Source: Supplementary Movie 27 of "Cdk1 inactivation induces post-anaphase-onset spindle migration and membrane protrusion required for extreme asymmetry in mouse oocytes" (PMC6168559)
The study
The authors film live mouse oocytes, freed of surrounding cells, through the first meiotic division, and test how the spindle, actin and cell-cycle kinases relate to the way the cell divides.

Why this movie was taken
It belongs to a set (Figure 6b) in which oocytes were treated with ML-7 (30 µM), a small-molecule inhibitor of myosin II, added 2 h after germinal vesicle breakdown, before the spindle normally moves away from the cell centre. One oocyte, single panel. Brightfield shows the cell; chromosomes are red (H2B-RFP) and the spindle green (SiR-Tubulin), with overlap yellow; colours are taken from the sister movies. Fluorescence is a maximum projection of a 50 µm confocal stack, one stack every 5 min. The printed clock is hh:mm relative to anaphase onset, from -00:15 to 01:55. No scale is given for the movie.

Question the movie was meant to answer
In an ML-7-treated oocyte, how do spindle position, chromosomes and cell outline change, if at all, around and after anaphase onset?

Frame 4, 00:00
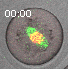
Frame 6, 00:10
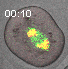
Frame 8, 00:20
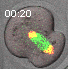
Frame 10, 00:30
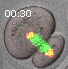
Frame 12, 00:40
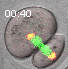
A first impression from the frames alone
Spindle elongation is strongly one-sided: the inner set stays nearly in place while the outer set does nearly all the travelling. Seen: after separation at 00:05 the inner set barely moves from its place in the cell, apart from a brief outward step around 00:30, while the outer set advances to near its cortex by 00:40. The midpoint therefore moves off centre although the metaphase spindle was nearly central. Established: untreated mouse oocytes also move their spindle quickly after anaphase onset (PMC7341875). Inference: sliding may combine with net transport by actin or flow. Alternatively the inner end is anchored or meets more resistance while sliding pushes the outer end. Because migration before onset probably failed under ML-7, the movie may isolate a late, partly myosin-II-independent movement.

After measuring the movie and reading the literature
Moving spindle makes inner chromosomes appear parked
In this one myosin-inhibited mouse egg, one chromosome set stays put while the other travels, which fits a spindle that moves bodily toward the cell edge while it separates its chromosomes, a migration the source paper already reports.

What could not be tested comes first. There are no 3D tracks, no mark on the spindle lattice and no actin signal in this oocyte, so the cause of its movement is untested.

The observation holds in this one oocyte. From 00:05 to 00:40 the inner chromosome set changes by 0.4 px along the spindle axis and the outer set by 17.3 px, at three thresholds. The same contrast appears relative to the cell centroid, and drift is too small to explain it.

'One-sided elongation' is the less likely description. The midpoint of the sets moves 8.9 px while their half-separation grows 8.5 px, so forward transport and poleward separation cancel for the inner set. That is only arithmetic; pole movement has to decide. The inner pole edge moves 5.8 px outward in the stage frame, or 4.2 px from its metaphase mean. In two oocytes whose chromosomes reached the poles without migration, the rear edge did not move outward, so chromosome arrival alone does not produce such a shift.

Three results limit this. The distance from rear pole to rear membrane grows as much in the non-migrating Movie 26 as in Movie 27, so I no longer use it. The inner pole moved only about half as far as the midzone, while the paper's control averages are nearly equal; some one-sided extension remains possible. Half or more of the shift overlaps visible furrowing, so the furrow may contribute, although Movie 28 starts migrating without one.

Across the other movies, 1 of 4 shows the same imbalance: untreated Movie 3, about 3.6 against 23 px. ML-7 Movie 26 lacks it early, with sets moving 5.8 and 8.4 px in opposite directions. Movie 28 separates symmetrically, then moves bodily, inner set 19.6 and outer 15.1 px. Movie 32 could not be measured. The pattern therefore occurs in 1 of 2 ML-7 oocytes and also without the drug.

The source paper already presents Movie 27 as spindle migration after anaphase onset and draws it in Fig. 6b. It quantifies lagging-pole and midzone movement in untreated oocytes, and shows that movement needs polymerised actin under Y-27632, not ML-7. PMC7341875 adds the speed profile. What remains is a per-set track that follows from the reported migration, so I score it low.

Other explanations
1. Inner end anchored or more resisted while sliding pushes out the outer end: about 0.12. For: inner chromosomes within about 1 px after 00:05; inner pole moves only half as far as the midzone. Against: inner pole edge moves 4-6 px outward and the two control edges do not; in Movie 28 the rear end moves freely, though under another drug.
2. Furrow ingression or cytoplasmic flow draws the midzone into the division plane: about 0.13 as main cause. For: half or more of the shift occurs after flattening or a notch is visible; in Movie 26 the midpoint moves late, from about +2 at 00:30 to +5 at 00:40, during furrowing. Against: notch only 1-3 px ahead of the midzone in Movie 27, near error; Movie 28 starts migrating with no visible furrow.
3. Tilt in projection: about 0.03. Projected length mostly increases and angle stays at 41-46 degrees, but no z data.
4. Stage or cell drift: about 0.02. Drift 1 px or less with one failed fit; centroid-relative tracks agree.

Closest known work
Nearest: PMC6168559 (source, opened): same event called migration, same elongation-plus-translocation reasoning in untreated oocytes; left over is only the per-set track under ML-7, a re-description of the published movement. PMC7341875 (opened): post-anaphase acceleration, lagging-pole and midzone displacement at 5-min steps, 3D tracking; Nampt depletion rather than myosin inhibition. PMC12621997 (excerpts opened): C. elegans zygote, poleward chromosome movement greater in the anterior set while the spindle shifts posteriorly; different cell and force source. PMC5192431 (not opened; search extract): Anaphase B review, background.

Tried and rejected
Rear-pole-to-membrane distance as proof of migration: rejected, because non-migrating Movie 26 gives the same growth as the cell elongates. Rear-membrane reference for Movie 3: dropped for the same reason; stage frame used instead. Earlier statement that both sets in Movie 28 shift 19-20 px: corrected to 19.6 (inner) and 15.1 px (outer). Drift and threshold artefacts: not found, except that some drift fits failed. Furrow plane clearly ahead of midzone: not established; no notch measurable at 00:10. Failed measurements not used: rear membrane in Movie 28 frame 16 and Movie 3 frames 9, 10, 12; cell masks in Movie 3 frames 6-7 and Movie 32. No micrometres, since the movie has no scale.

